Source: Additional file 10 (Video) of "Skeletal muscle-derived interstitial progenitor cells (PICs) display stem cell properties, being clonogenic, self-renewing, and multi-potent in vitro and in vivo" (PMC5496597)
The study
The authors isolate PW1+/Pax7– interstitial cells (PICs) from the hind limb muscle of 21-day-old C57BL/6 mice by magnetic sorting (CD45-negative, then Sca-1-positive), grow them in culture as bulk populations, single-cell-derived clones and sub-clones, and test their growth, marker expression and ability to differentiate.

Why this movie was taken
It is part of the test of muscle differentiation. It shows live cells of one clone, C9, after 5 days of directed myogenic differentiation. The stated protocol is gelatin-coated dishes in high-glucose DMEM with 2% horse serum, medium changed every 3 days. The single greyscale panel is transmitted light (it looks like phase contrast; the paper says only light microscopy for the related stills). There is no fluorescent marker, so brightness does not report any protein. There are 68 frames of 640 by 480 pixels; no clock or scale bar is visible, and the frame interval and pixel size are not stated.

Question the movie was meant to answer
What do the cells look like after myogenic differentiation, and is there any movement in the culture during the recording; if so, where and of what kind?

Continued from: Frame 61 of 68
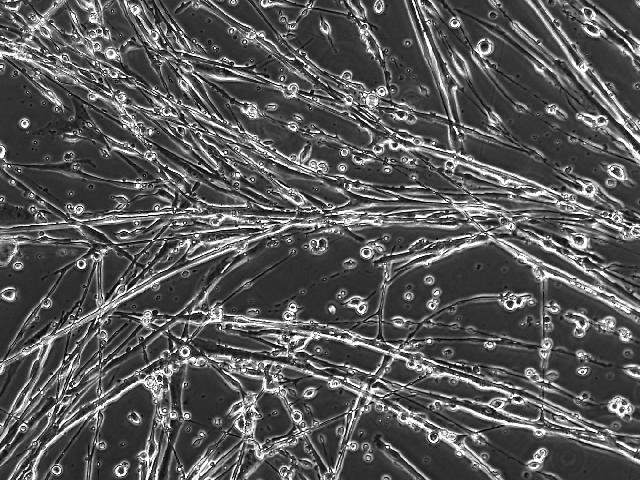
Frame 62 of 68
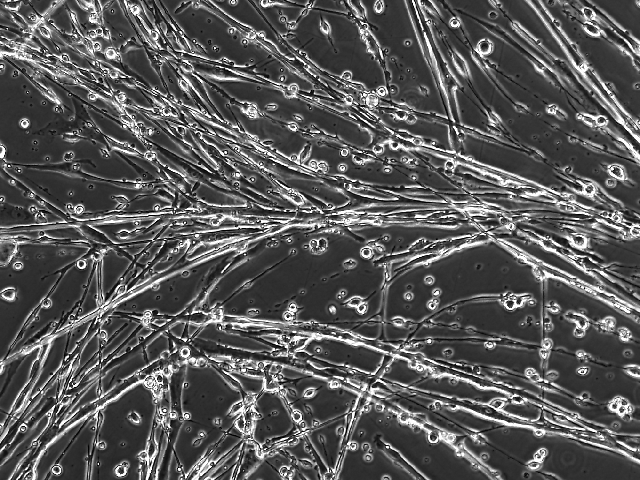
The lower bundles are twitching again only about three frames after the pull at frame 59, and this is a full pull. The bridging strand was relaxed at frame 61. Now it has lost most of its dark core and runs straighter, its side process is faint, and its foot has slid away from that process as far as in any earlier twitch, about 3% of the strand's length. On the lowest bundle beyond the steep crossing cable, the attached round cells smear together and the fine process between the two lower bundles fades. Loose cells in the gap stay crisp.

The stretch of the lower bundle past the steep cable shortens again, and the oblique fibre joining the central cable shifts with it, so the same contractile sites are active as before.

The short interval means the slower pace did not last: three to eight frames between movements now fits variable spontaneous firing, probably because the myotube membrane reaches threshold at uneven times. Relaxation hasn't been seen yet.

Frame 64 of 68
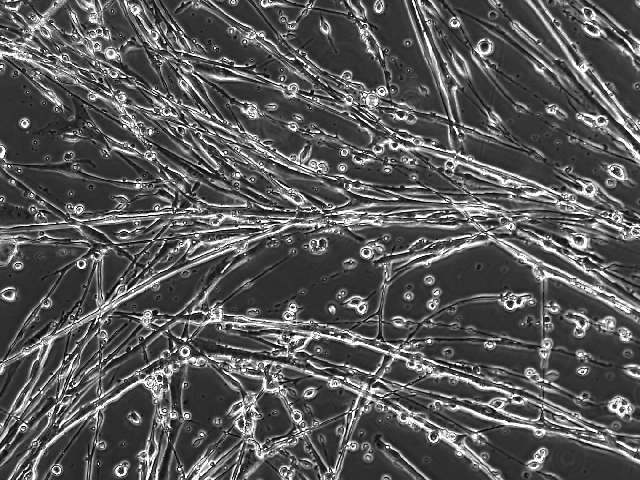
The lower bundles have relaxed again, completing the contraction seen at frame 62. At frame 63 the bridging strand is still pale and straight, its foot still slid away from the side process, and the round cells on the lowest bundle beyond the steep crossing cable are still smeared. By frame 64 those cells are distinct, and the strand has regained its dark core, bend and firm side process, while loose cells in the gap stay put.

The foot has slid back toward the side process and the shortened stretch of the lower bundle has lengthened. The pull did not visibly grow after frame 62, while the oblique fibre joining the central cable moved slightly farther at frame 63, in keeping with its habit of running late.

The excursion stays near its peak for two frames, as at frames 11 and 12, which could mean a briefly held contraction or two exposures that both fell within one twitch. Release within one frame again fits calcium reuptake, crossbridge detachment and elastic recoil, all inferred. The attachments still hold.

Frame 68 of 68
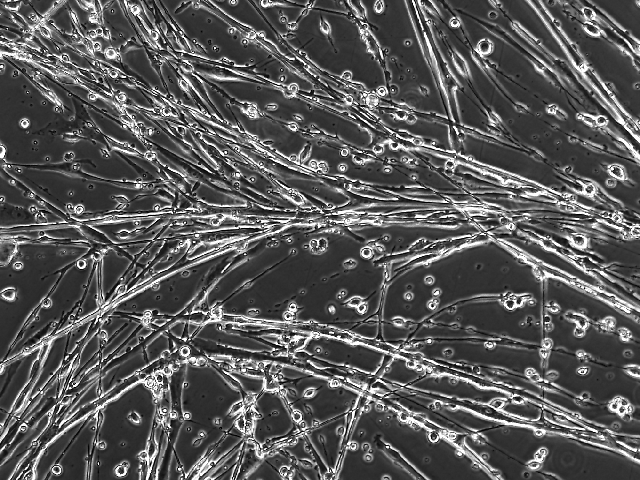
The lower bundles twitch once more, almost as soon as they had relaxed, then rest until the recording ends. At frame 65 the bridging strand is paler and straighter and its side process fades, while round cells on the lowest bundle smear beyond the steep crossing cable. The strand's foot slides only about a third as far as in the full pulls, as at frame 38, and the oblique fibre joining the central cable moves little. By frame 66 the strand has its dark core and bend back and those cells are distinct; all hold through frame 68, as do the loose cells in the gap.

This onset comes about three frames after the one at frame 62, so the fibres can be re-excited soon after relaxing, probably once the membrane and calcium store have recovered enough.

Across the movie, repeated, reversible pulls are strongest in the lower bundles and strand, but the oblique fibre and fibres in the mat beyond the central cable move with them. The bundle carrying the strand shortens by about 1% past the steep cable each time it pulls fully. This supports spontaneous contraction by at least one functional myotube in clone C9, and probably more than one. Calcium, sarcomeres and the outline of the pulling cells remain unseen, and the strand's attachments survive throughout.

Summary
Five days after mitogens were lowered, clone C9 forms aligned, myotube-like bundles joined by taut strands, and some of these fibres contract spontaneously. The strand bridging the gap below the central cable acts as a passive tension gauge. When the lower fibres pull, its foot slides along the bundle by about 2 to 3% of the strand's length and it straightens and smears, while its top holds. On release, its bend and dark core return, usually within one or two frames. In each full pull the lower bundle itself shortens by about 1% just past the steep crossing cable, so the shortening can be placed, though not assigned to one cell.

Twitches fall near frames 3, 7, 11–12, 16, 21, 25, 33, 38, 42, 45, 53, 59–60, 62–63 and 65, with a faint one near 29. Up to frame 45 they come three to five frames apart, most often four or five. They then become uneven, with gaps of eight and six frames followed by two of three. The fibres rest from frame 66 to 68, and the attachments survive throughout.

In myotubes generally, membrane firing releases stored calcium, actomyosin shortens the fibre, and calcium reuptake relaxes it. Those steps, and fusion itself, are inferred here. The frame interval is unknown, so real rates cannot be given.

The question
After differentiation, the cells are mostly long, thin and bundled, with unfused spindle cells and many round, probably dying or detached bodies among them. The culture does move: brief, repeated, reversible pulls are strongest in the two lower bundles and the bridging strand. Smaller movements occur in the same twitches in the long oblique fibre that joins the central cable and in fibres of the mat beyond it. Compare frame 33, with the strand displaced, with frames 17 and 47, at rest; frames 21–22 and 25–26 show release. Loose bodies attached nearby stay put, so drift, refocusing or crawling cannot readily explain this.

The movie clearly answers whether and where there is movement. On the kind, twitching is the best explanation, supported by repeated shortening at one place, but sarcomeres, nuclei and the outlines of the pulling cells are unresolved.

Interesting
1. Fibres far apart in the network move in the same twitches, although most cells shift little or not at all. Mechanical links could spread one pull, or several myotubes could fire nearly together. Rat myotube cultures without neurons show near-synchronous firing and signs of electrical coupling, perhaps through incomplete fusion [PMC5095645]. That the movements coincide is fairly certain, the cause is not. Calcium imaging across the field, with a contraction blocker such as blebbistatin or a gap-junction blocker, would separate the two.

2. The oblique fibre runs late: it is still displaced at frames 8, 13, 26 and 46, when the strand is back or returning, and has hardly moved when the lower bundles start at frames 5, 24, 32 and 52. A second myotube out of step, or slower recoil of one long fibre, could do this. The lag is moderately certain, its cause is not. High-speed imaging, or laser-cutting the fibre or the lower bundle, would help.

3. The pace is loosely regular for the first two-thirds of the movie and then uneven, without external stimulation. Membrane firing or calcium-store recovery could set it, and twitches that fell between exposures would distort it. The change is moderately certain, its mechanism a guess. Longer, timed recordings with tetrodotoxin, nicotinic blockers or ryanodine-receptor inhibitors would test this.

